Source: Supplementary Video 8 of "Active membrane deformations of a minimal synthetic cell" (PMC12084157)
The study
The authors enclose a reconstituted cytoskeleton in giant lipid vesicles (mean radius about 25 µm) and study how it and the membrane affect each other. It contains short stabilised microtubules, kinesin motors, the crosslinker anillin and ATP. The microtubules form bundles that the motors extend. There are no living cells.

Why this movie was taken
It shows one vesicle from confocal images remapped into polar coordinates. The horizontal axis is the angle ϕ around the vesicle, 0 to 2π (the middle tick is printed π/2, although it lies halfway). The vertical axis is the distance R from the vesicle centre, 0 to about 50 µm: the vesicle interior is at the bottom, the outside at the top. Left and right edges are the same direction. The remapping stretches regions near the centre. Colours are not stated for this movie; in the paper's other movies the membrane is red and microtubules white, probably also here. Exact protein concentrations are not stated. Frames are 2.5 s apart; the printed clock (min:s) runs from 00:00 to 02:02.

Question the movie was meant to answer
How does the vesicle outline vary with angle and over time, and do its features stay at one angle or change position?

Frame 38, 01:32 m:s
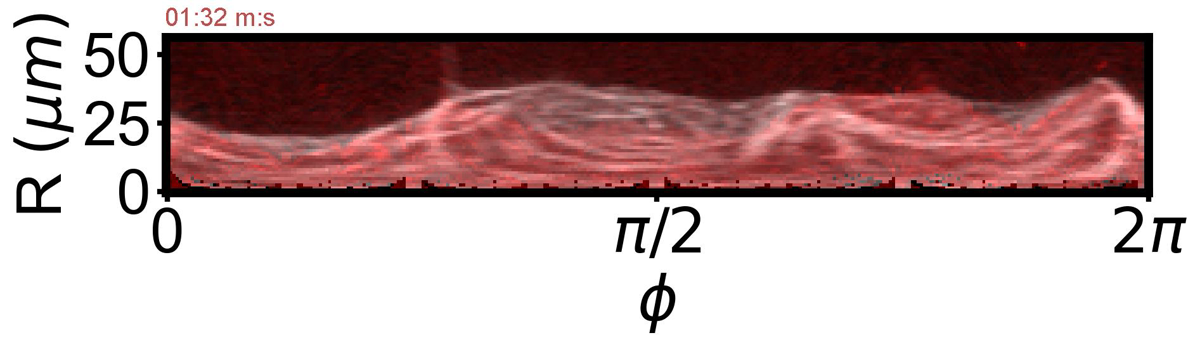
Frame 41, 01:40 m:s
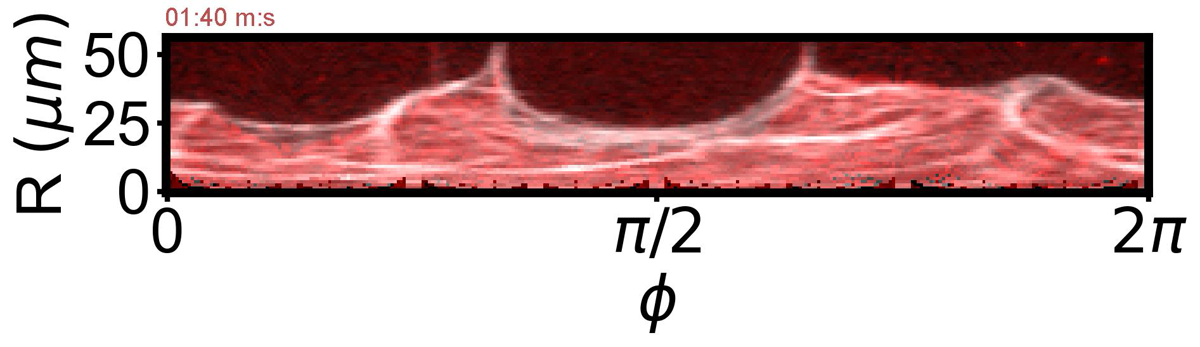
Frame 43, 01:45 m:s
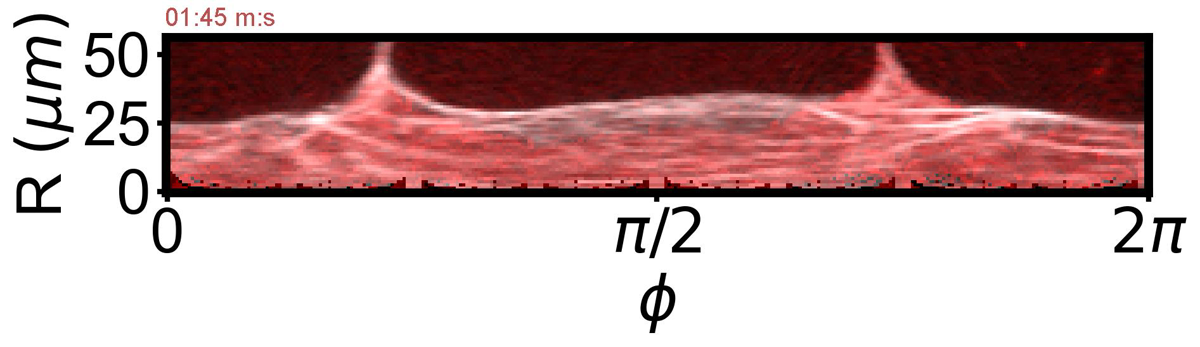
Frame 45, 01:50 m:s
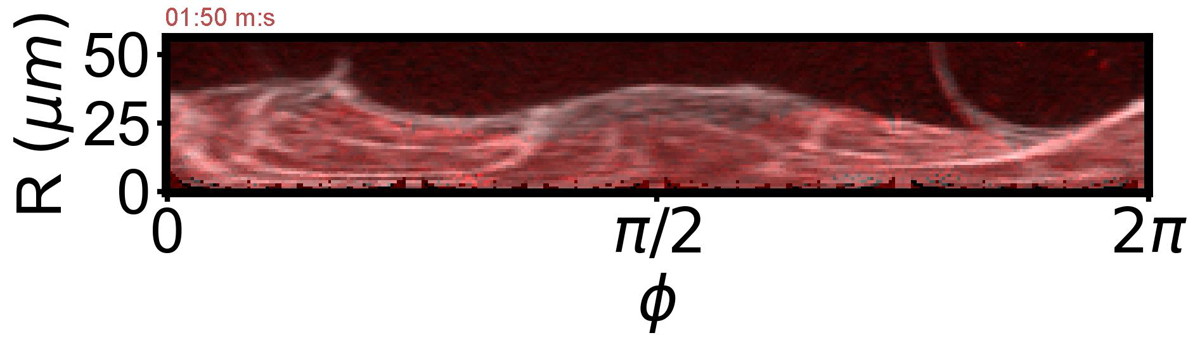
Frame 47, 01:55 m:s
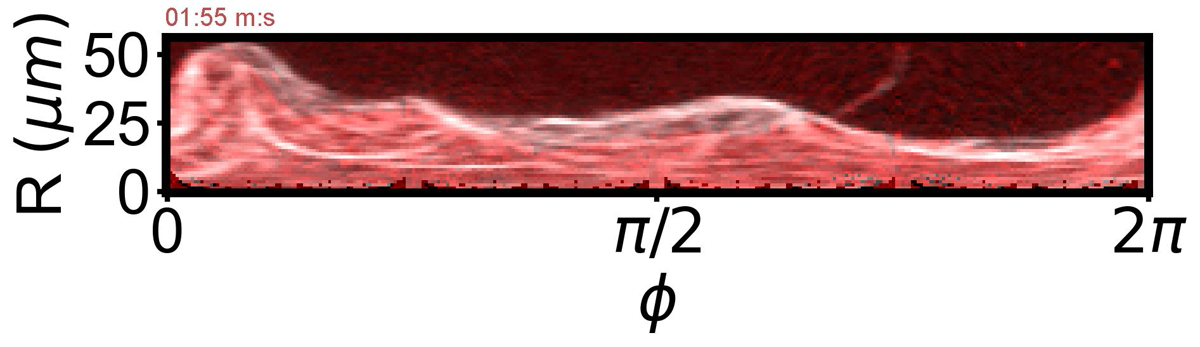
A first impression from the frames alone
The change from flat-sided to lemon shape fits one nearly straight bundle moving sideways from the membrane to the vesicle's middle. Frames show: at 01:40 tube feet near 40 µm at 0.68π and 1.31π flank a trough of about 22 µm. A straight chord between such feet passes about 22 µm from the centre, matching the trough. By 01:45 the feet are about π apart and the side has bulged. Rough geometry puts the feet about 67 µm apart before and 75 µm after, so their spacing changes little although their directions change greatly. Inference: one strut may have carried both tubes and slid from an off-centre chord toward a diameter, perhaps driven by membrane tension, instead of being replaced by new supports as the notes suggest. An instability moving a pressed rod from cortex to axis would be a distinct shape transition.

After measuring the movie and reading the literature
No inner rod seen; flat side bows outward
In the one event examined, an artificial cell changes from a flat-sided to a lemon shape while its flat side, still lined by filaments, bows outward, and no single rod is detected running between the two tubes at its ends.

First, what could not be tested: no published 3D view covers the event, so no bundle's identity or length was followed, and no rod model was compared. The sliding rod is therefore unsupported rather than strictly excluded. Everything here is one event in one vesicle.

The first reader saw a flat side between two tubes become a lemon shape, and proposed that one stiff bundle slid from the membrane to the middle. The geometry is real. In the polar movie the tubes move from 0.67π/1.31π to 0.44π/1.47π between frames 41 and 43, and the side at π goes from 23 to 34 µm.

The movie is Supplementary Video 1, mirrored and sampled every second frame: 50 of 50 frames match Video 1 frame 2k-1 at correlation 0.91-0.95. By that clock the change takes 10 s, not the printed 5 s. In Video 1 frames 81-85 the tube feet stay 80-87 µm apart, and the line joining them passes from 27 µm off the centroid to 4 µm beyond it. Foot spacing is shorter before and after, 67-73 µm.

A line between the feet is bright only while it coincides with the flank (contrast 1.68-1.78, frames 81-82). At frames 83-85 it is 1.20, 1.04 and 1.22; 5 of 5 visible bands score 1.63-1.88, and arbitrary lines in frames 84-85 score 1.07-1.53. A bright microtubule rim stays 2-3 µm inside the outline in 7 of 7 frames while the outline bows to 34 µm beyond the chord and its arc grows from 81 to 105 µm. Upper-tube bundles splay along the flanks, and a 3D view from just before shows a broad, many-bundled face.

Against this reading: a projected surface layer makes a bright rim by itself; frame 85's 1.22 exceeds 17 of 24 random lines; frame 83 has no null; and inner bands lie near the flank before, and either side of the chord at frame 84. A faint or curved inner bundle, or tilt of the vesicle (area falls 7%), remains possible.

The best account, about 75%, is ordinary here: bundles poke tubes at the ends and tangential bundles bow with the membrane between them, both behaviours reported by the paper. The cause is inferred. Nearest other work opened is fascin-actin vesicles with an axial bundle and a tube at each end; that axial bundle is what is missing here. Fig. 2 and the supplementary figure images were not opened. Fig. 4b appears to be frame 42; its flow arrows converge while the feet separate, a flag only, since flow was not measured.

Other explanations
(a) One strut sliding from chord to diameter at constant length (reader): about 5%. For: chord 79.6-86.6 µm over 81-85 and passing the centroid; inner bundles exist. Against: no straight chord line above the null range in frames 84-85; bundles splay at the upper tube.
(b) Flank bundles replaced by new axial supports: about 5%. For: bundles rearrange at the lower pole. Against: same missing axial line.
(c) Rotation or tilt changing the silhouette as main cause: about 12%. For: projected area falls 7%, interior bundles move, only 2D positions, rim brightness can be a limb effect. Against: flank looks continuous by eye at 2.5 s intervals; no 3D data at 81-85.
(d) Recentring of the polar map adds to the apparent angular swing, but the change is also visible in Cartesian images.
(e) Splice, repeat or noise: rejected, 50 of 50 frames match successive odd Video 1 frames.
Remaining about 3%: other.

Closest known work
PMC12084157 (source, opened): nearest; same vesicle, reports poking and buckling. Left as new: only the description of this one event.
PMC7680900 (opened, passages): nearest other paper; fascin-actin bundles in small GUVs lie straight at the midplane and protrude as tubes from both ends. Same: two opposite tubes. Differs: passive actin with a visible axial bundle; here none detected.
PMC12709404 (opened, passages): simulated active filaments make tubes and branched networks; no cortex-to-axis transfer in the passages read.
Abstract or opening only, not opened: PMC8668962 (active filaments form rings and caps that reshape vesicles), PMC10690299 (spindle vesicles need point forces at poles), PMC13475500 (filament loops in vesicles).

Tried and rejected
Bundle identity from the polar movie: abandoned once the undistorted, denser recording was found. Area-curve matching to Video 1 failed (r at most 0.35); mirrored template matching worked. A check clipped the bulge at 33.8 µm and its chord contrast depended on foot placement; a check widened the range and added foot jitter, random-line null and visible-band controls. Equality of jitter trials between chord and null, and a null for frame 83, were not done. No 3D rotation exists in Videos 2 or 4 for frames 81-85.

